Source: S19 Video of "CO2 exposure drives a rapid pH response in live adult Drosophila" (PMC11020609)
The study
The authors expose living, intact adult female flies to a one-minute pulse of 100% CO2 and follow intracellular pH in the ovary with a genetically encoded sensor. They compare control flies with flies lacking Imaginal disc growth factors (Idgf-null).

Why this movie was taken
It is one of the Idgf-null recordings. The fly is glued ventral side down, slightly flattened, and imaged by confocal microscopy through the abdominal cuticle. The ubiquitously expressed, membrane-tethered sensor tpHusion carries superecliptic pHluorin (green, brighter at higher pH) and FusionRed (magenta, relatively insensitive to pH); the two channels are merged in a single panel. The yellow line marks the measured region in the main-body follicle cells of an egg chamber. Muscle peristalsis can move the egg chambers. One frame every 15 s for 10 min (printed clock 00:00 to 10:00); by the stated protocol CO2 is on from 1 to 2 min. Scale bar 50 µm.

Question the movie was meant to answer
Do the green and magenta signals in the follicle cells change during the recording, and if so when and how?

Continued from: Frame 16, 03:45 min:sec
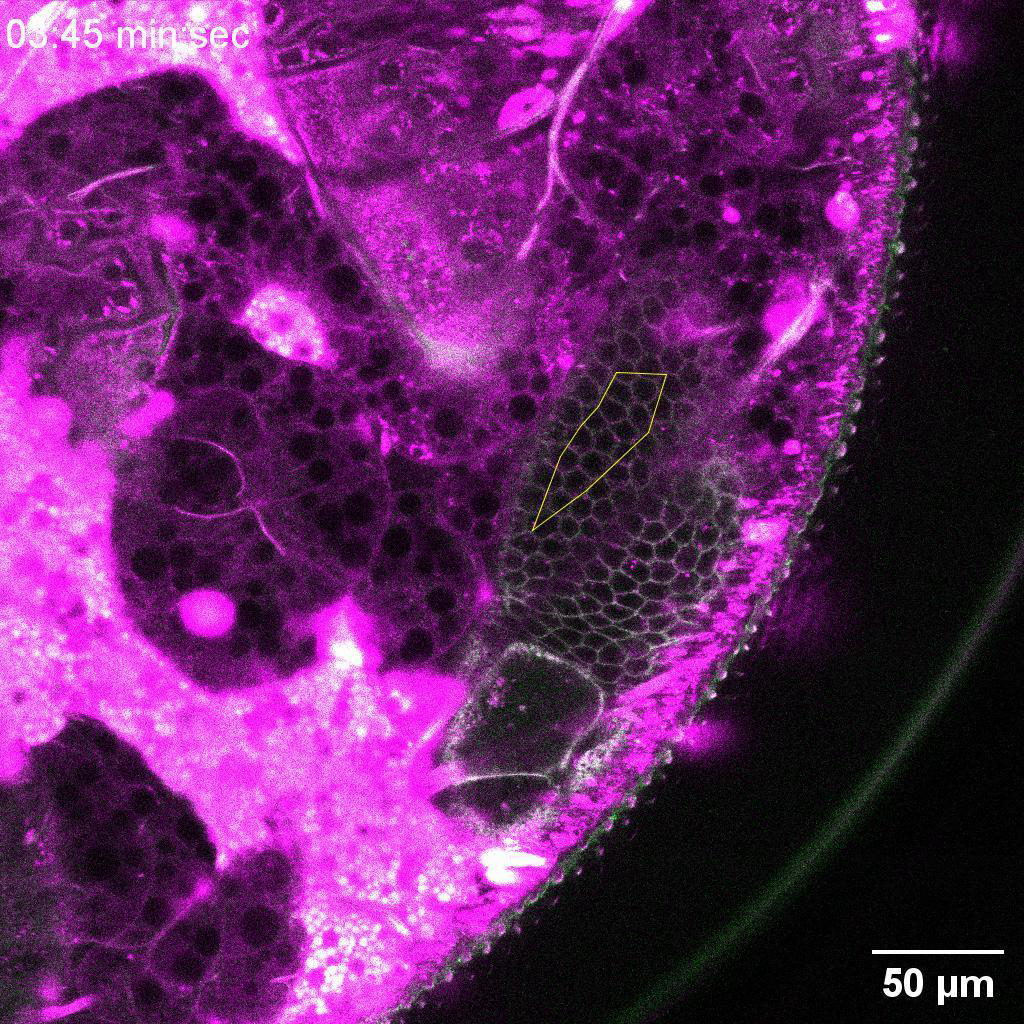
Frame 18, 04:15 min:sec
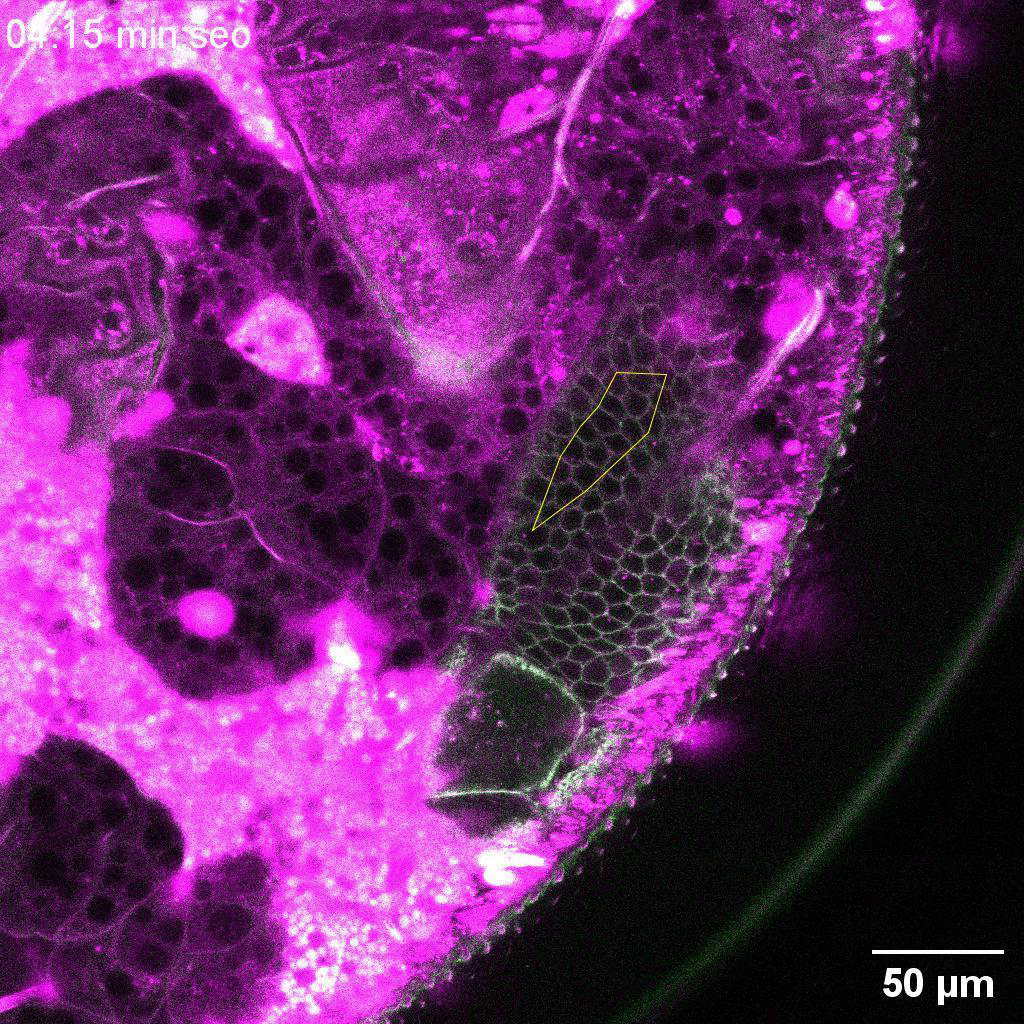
The follicle cells continue to clear their acid load, and the measured cells are now near nine-tenths of their starting reporter balance. The honeycomb near the probable nurse-cell compartment, still a little behind its own start, shows a pale, nearly even mix turning toward pHluorin, and the compartment's rim follows. The gain from 03:45 through 04:00 to 04:15 is steady, and the tissue movement at 04:15 adds no visible jump, so change of plane explains little of it.

More than two minutes after gas-off, most of the excess CO2 has probably left. The remaining rise may depend more on acid export, but this movie cannot separate the two.

The abdominal wall, pushed outward during the pulse, has settled back to within about 2 µm of its resting position. Body-wall tone is therefore probably returning along with pH. The egg chamber and the fat-body lobes shift together by 04:15, and the flattened follicle-cell rows beside the large compartment open into rounder polygons, so this distortion again reverses.

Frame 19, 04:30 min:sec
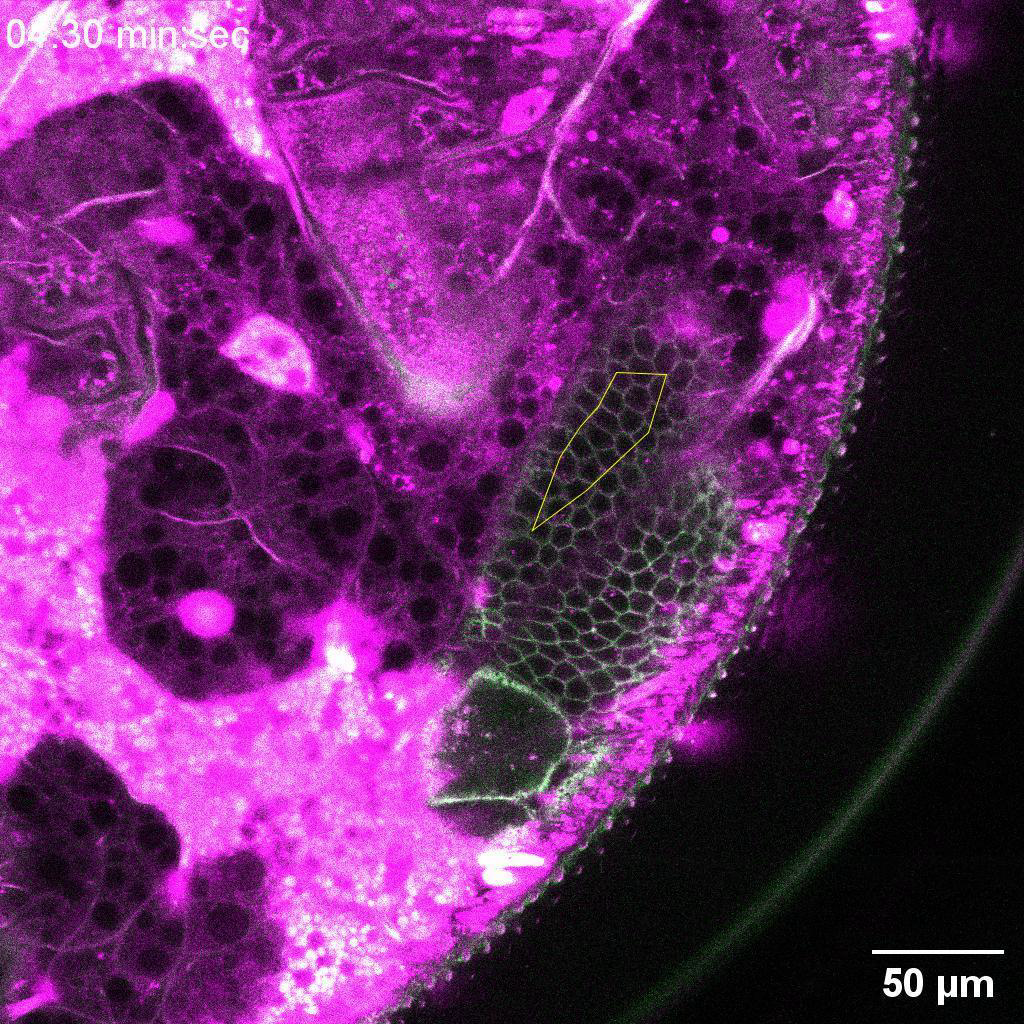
The follicle cells keep recovering from the acid load. pHluorin now clearly dominates the rim of the probable nurse-cell compartment, the nearby honeycomb has regained nearly nine-tenths of its starting reporter balance, and the dimmer measured cells gain a little too. Residual CO2 washout and acid export are probably both still raising pH. The egg chamber moves, and its borders look crisper in places, so some of the brightening may come from a change of plane. The shift in reporter balance, however, extends the trend of the past minute.

The tapering structure pushes roughly 10 µm toward the fat body and the large compartment slides, while the fat-body lobe crossed by a fine trachea hardly moves. This points to local gut or ovarian muscle rather than the whole fly shifting. That lobe stays FusionRed-dominated, but it looked the same before CO2. A low resting pHluorin balance therefore explains its look better than slow recovery.

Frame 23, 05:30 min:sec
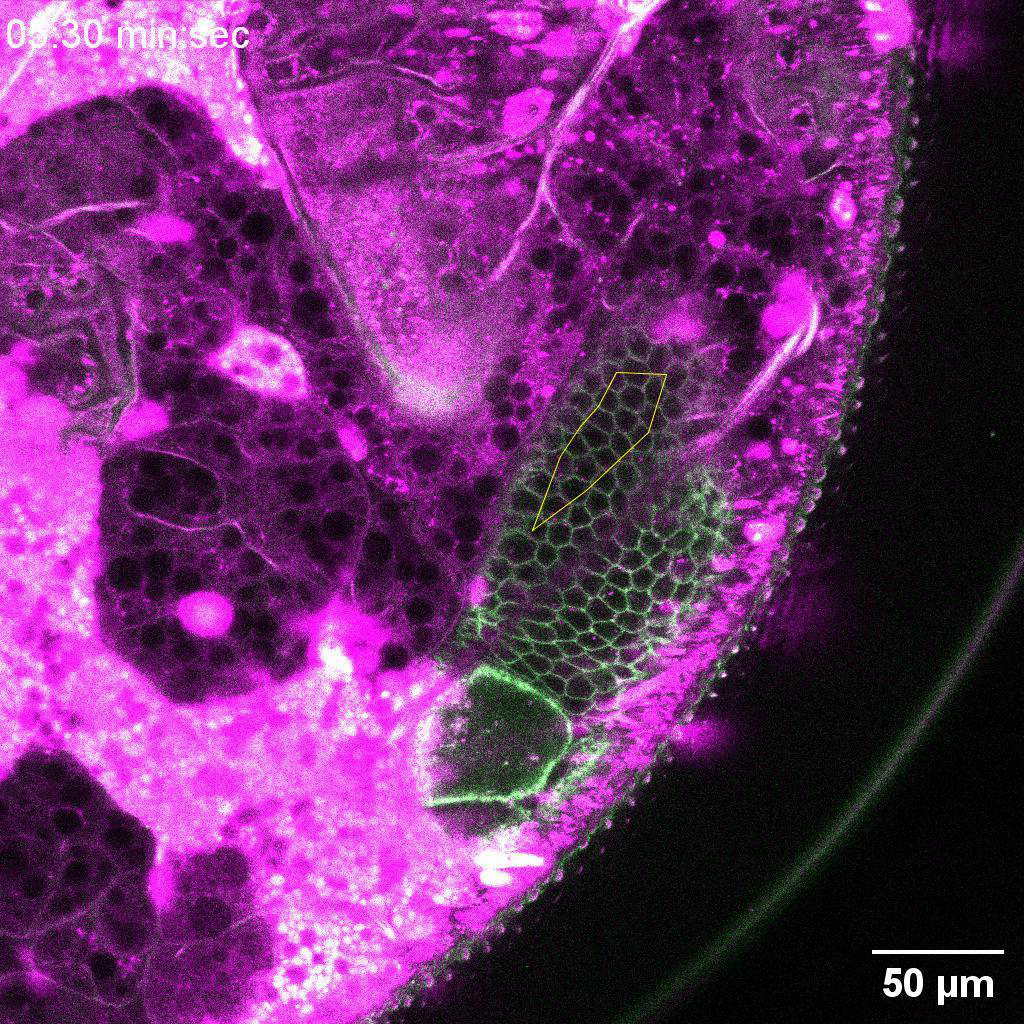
The follicle cells have regained the reporter balance they had before CO2. The measured cells reach it at about 05:00, three minutes after gas-off, and pass slightly beyond it by 05:30; the honeycomb nearer the probable nurse-cell compartment does the same, and that compartment's rim is strongly pHluorin-dominated. The gain builds gradually over the minute while the egg chamber stays nearly in place, so a change of plane explains it poorly.

By now the excess CO2 has probably gone, and continued acid export could carry pH to or a little above its resting value. Reporter balance is not an absolute pH, so depth and small changes in FusionRed still limit how exactly the two states can be matched. Flies without Idgfs can therefore restore follicle-cell pH at least approximately, though their speed relative to controls cannot be judged here.

The fat-body lobes remain FusionRed-dominated, as before CO2, even as they shift slightly relative to the egg chamber, so local muscle activity continues.

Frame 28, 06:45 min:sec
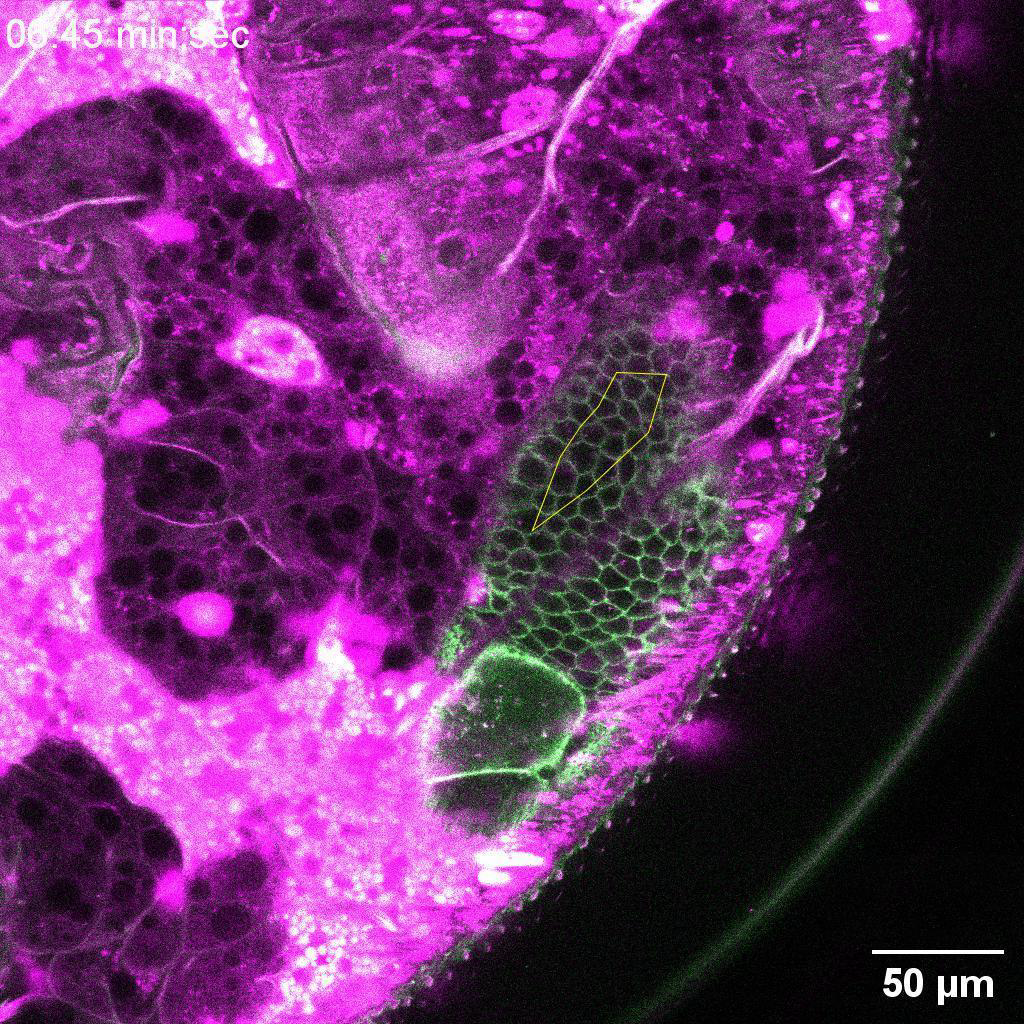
The follicle cells have finished shedding the acid load, and their reporter balance is levelling off above where it began. The measured cells gain about a tenth more between 05:30 and 06:45, ending roughly a fifth above their starting balance; the honeycomb nearer the probable nurse-cell compartment ends about 15% above. FusionRed is back at its starting strength, so the excess comes from pHluorin. Acid exporters activated by the load could briefly leave the cells more alkaline than before, but a different depth or set of cells could also contribute.

Muscle activity continues. A band of follicle cells looks drawn out at 05:45, and another, closer to the large compartment, at 06:00; both are regular polygons by 06:15. Confinement to narrow bands strengthens the view that tissue moved during scanning, rather than cells remodelling. The tapering structure pulls back about 12 µm, mostly by 06:00. By 06:45 the egg chamber has shifted and more of a neighbouring compartment has come into view, so small brightness changes there need not reflect pH. The fat body remains mostly FusionRed.

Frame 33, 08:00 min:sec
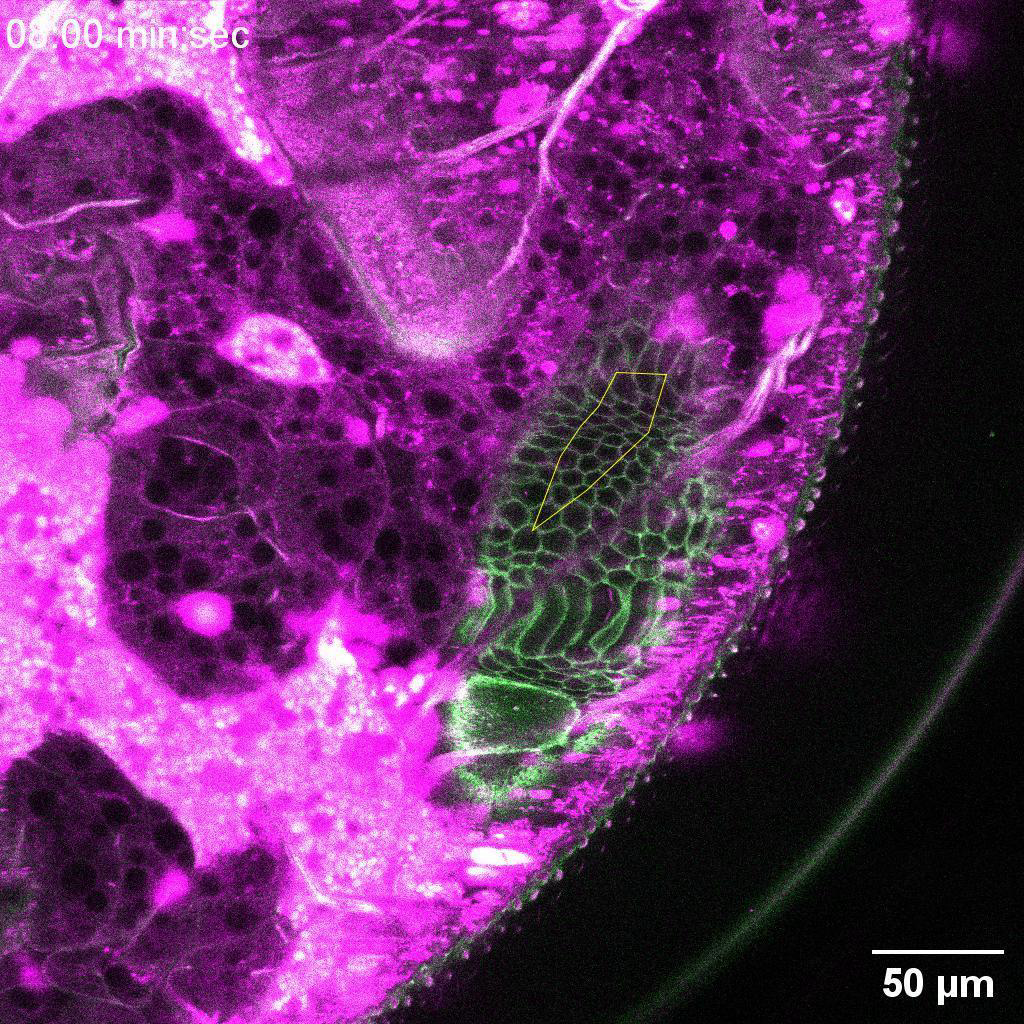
The follicle cells hold the pH they had regained, now six minutes after gas-off. Borders in the measured region keep the same modest lean toward pHluorin through 07:45, and the honeycomb nearer the probable nurse-cell compartment stays strongly pHluorin-dominated. This supports the levelling off suggested at 06:45: acid production and export are probably near balance, though a slow drift would be hard to see.

The ovary keeps contracting. A strand that continues into the trachea-like tube beside the egg chamber crosses the epithelium more distinctly at 07:00, so it is probably a trachea. Follicle cells beside the large compartment look drawn out at 07:15, are compact polygons again by 07:30, and are drawn out once more at 08:00, when rows in the measured region also look squashed. Stretched and squashed rows within one image fit tissue moving back and forth during the scan. The adjacent fat-body lobe is barely distorted, so the pull is probably local to the ovary. Small brightness changes at 08:00 therefore say little about pH.

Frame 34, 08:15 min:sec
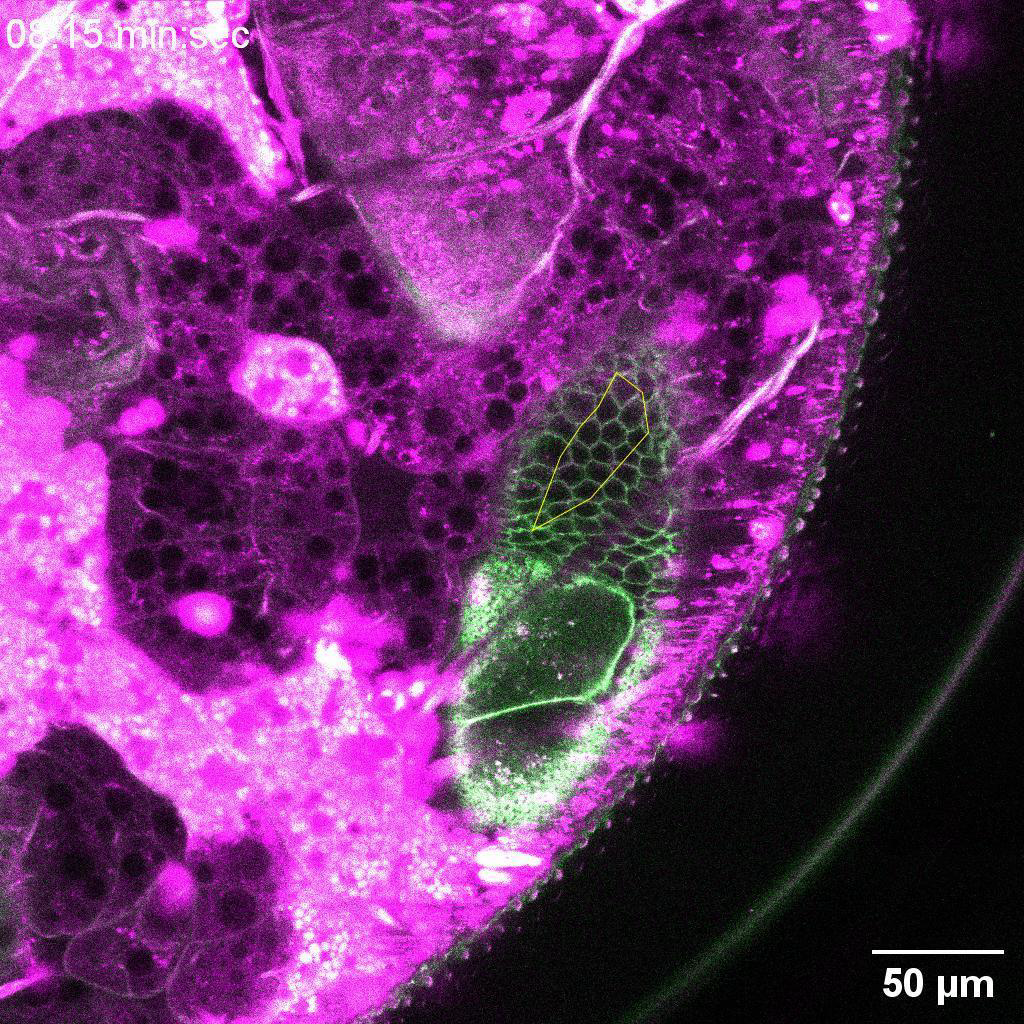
The follicle cells keep their regained pH while a strong contraction begins to pull the egg chamber toward the tapering structure. Borders in the measured region still lean modestly toward pHluorin, and the drawn-out cells seen at 08:00 are gone. Regular polygons again fill the measured region, supporting scan-time distortion rather than remodelling.

The germline end slides and opens up in the image. The large, probable nurse-cell compartment, foreshortened at 08:00, now reaches about 40 µm farther and occupies the place where rows of follicle cells lay 15 s earlier. Its pHluorin-dominated boundary with the neighbour behind it, already in view at 08:00, moves about 15 to 20 µm the same way, and movement during the scan probably exaggerates the stretch. The brighter, grainy tissue around the compartments probably reflects this new section rather than a pH jump.

This pull reaches beyond the ovary: a dark gap opens between fat-body lobes, the oval body beside them looks rounder, and the tapering structure retracts slightly. Gut, body-wall and ovarian muscle are all possible sources. The outline has been trimmed, so it samples a somewhat different set of follicle cells.

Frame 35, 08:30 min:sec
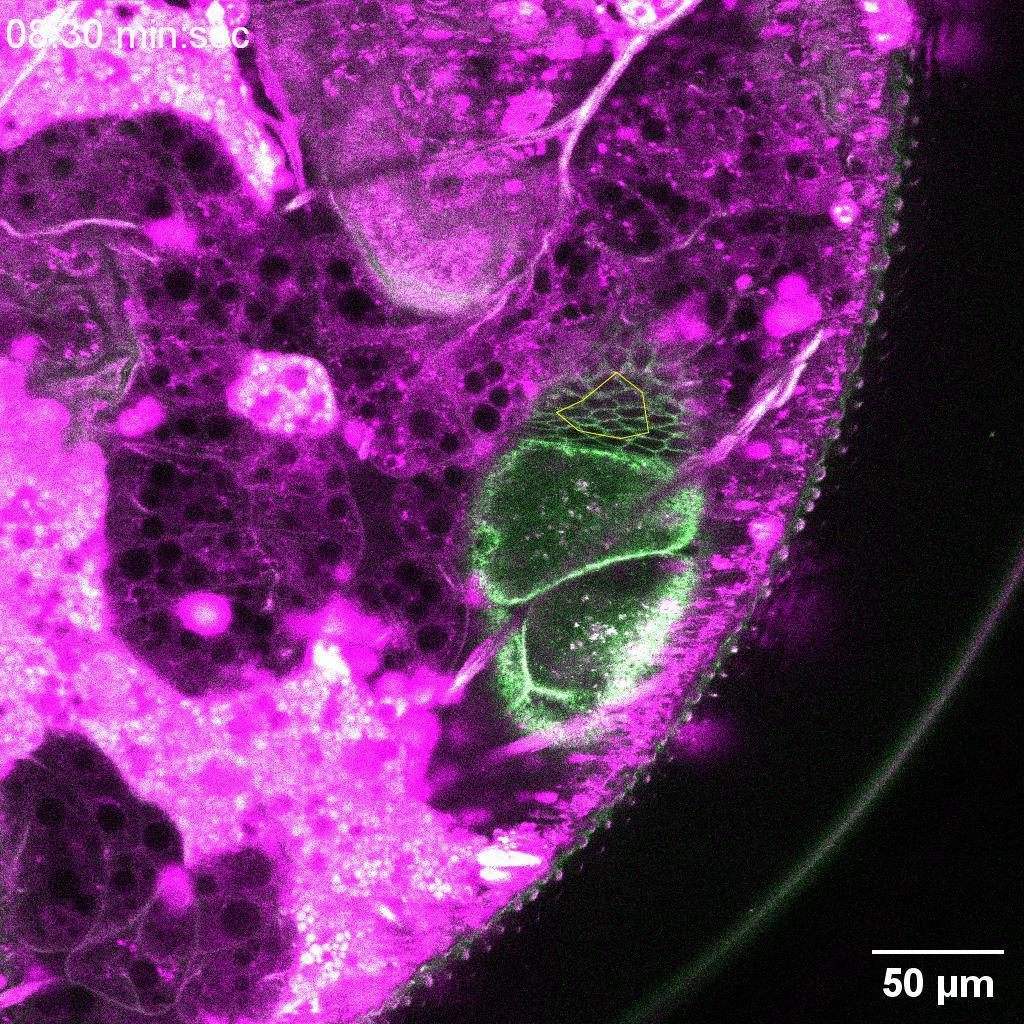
The egg chamber is pulled about 50 µm toward the tapering structure in 15 s, the largest displacement so far, while follicle-cell pH shows no clear change. The boundary between the two large compartments moves with it, and a dark gap opens behind the chamber. A third compartment now meets them at a Y-shaped junction, strengthening the case that these are clustered nurse cells. Neighbouring fat body barely moves, so ovarian muscle is a likely driver, although the tapering structure retracts about 10 µm in the same direction. Isolated ovaries do contract spontaneously, with waves that run along the organ in either direction (PMC1526757).

The oblique, probable trachea stays in place as the egg chamber slides past it, so it is anchored outside the moving chamber.

Only a cap of flattened follicle cells remains in plane, probably through tilt, scan-time distortion and some compression. Their borders still lean toward pHluorin, but the much smaller outline samples fewer, distorted cells, making a small ratio change here unreliable.

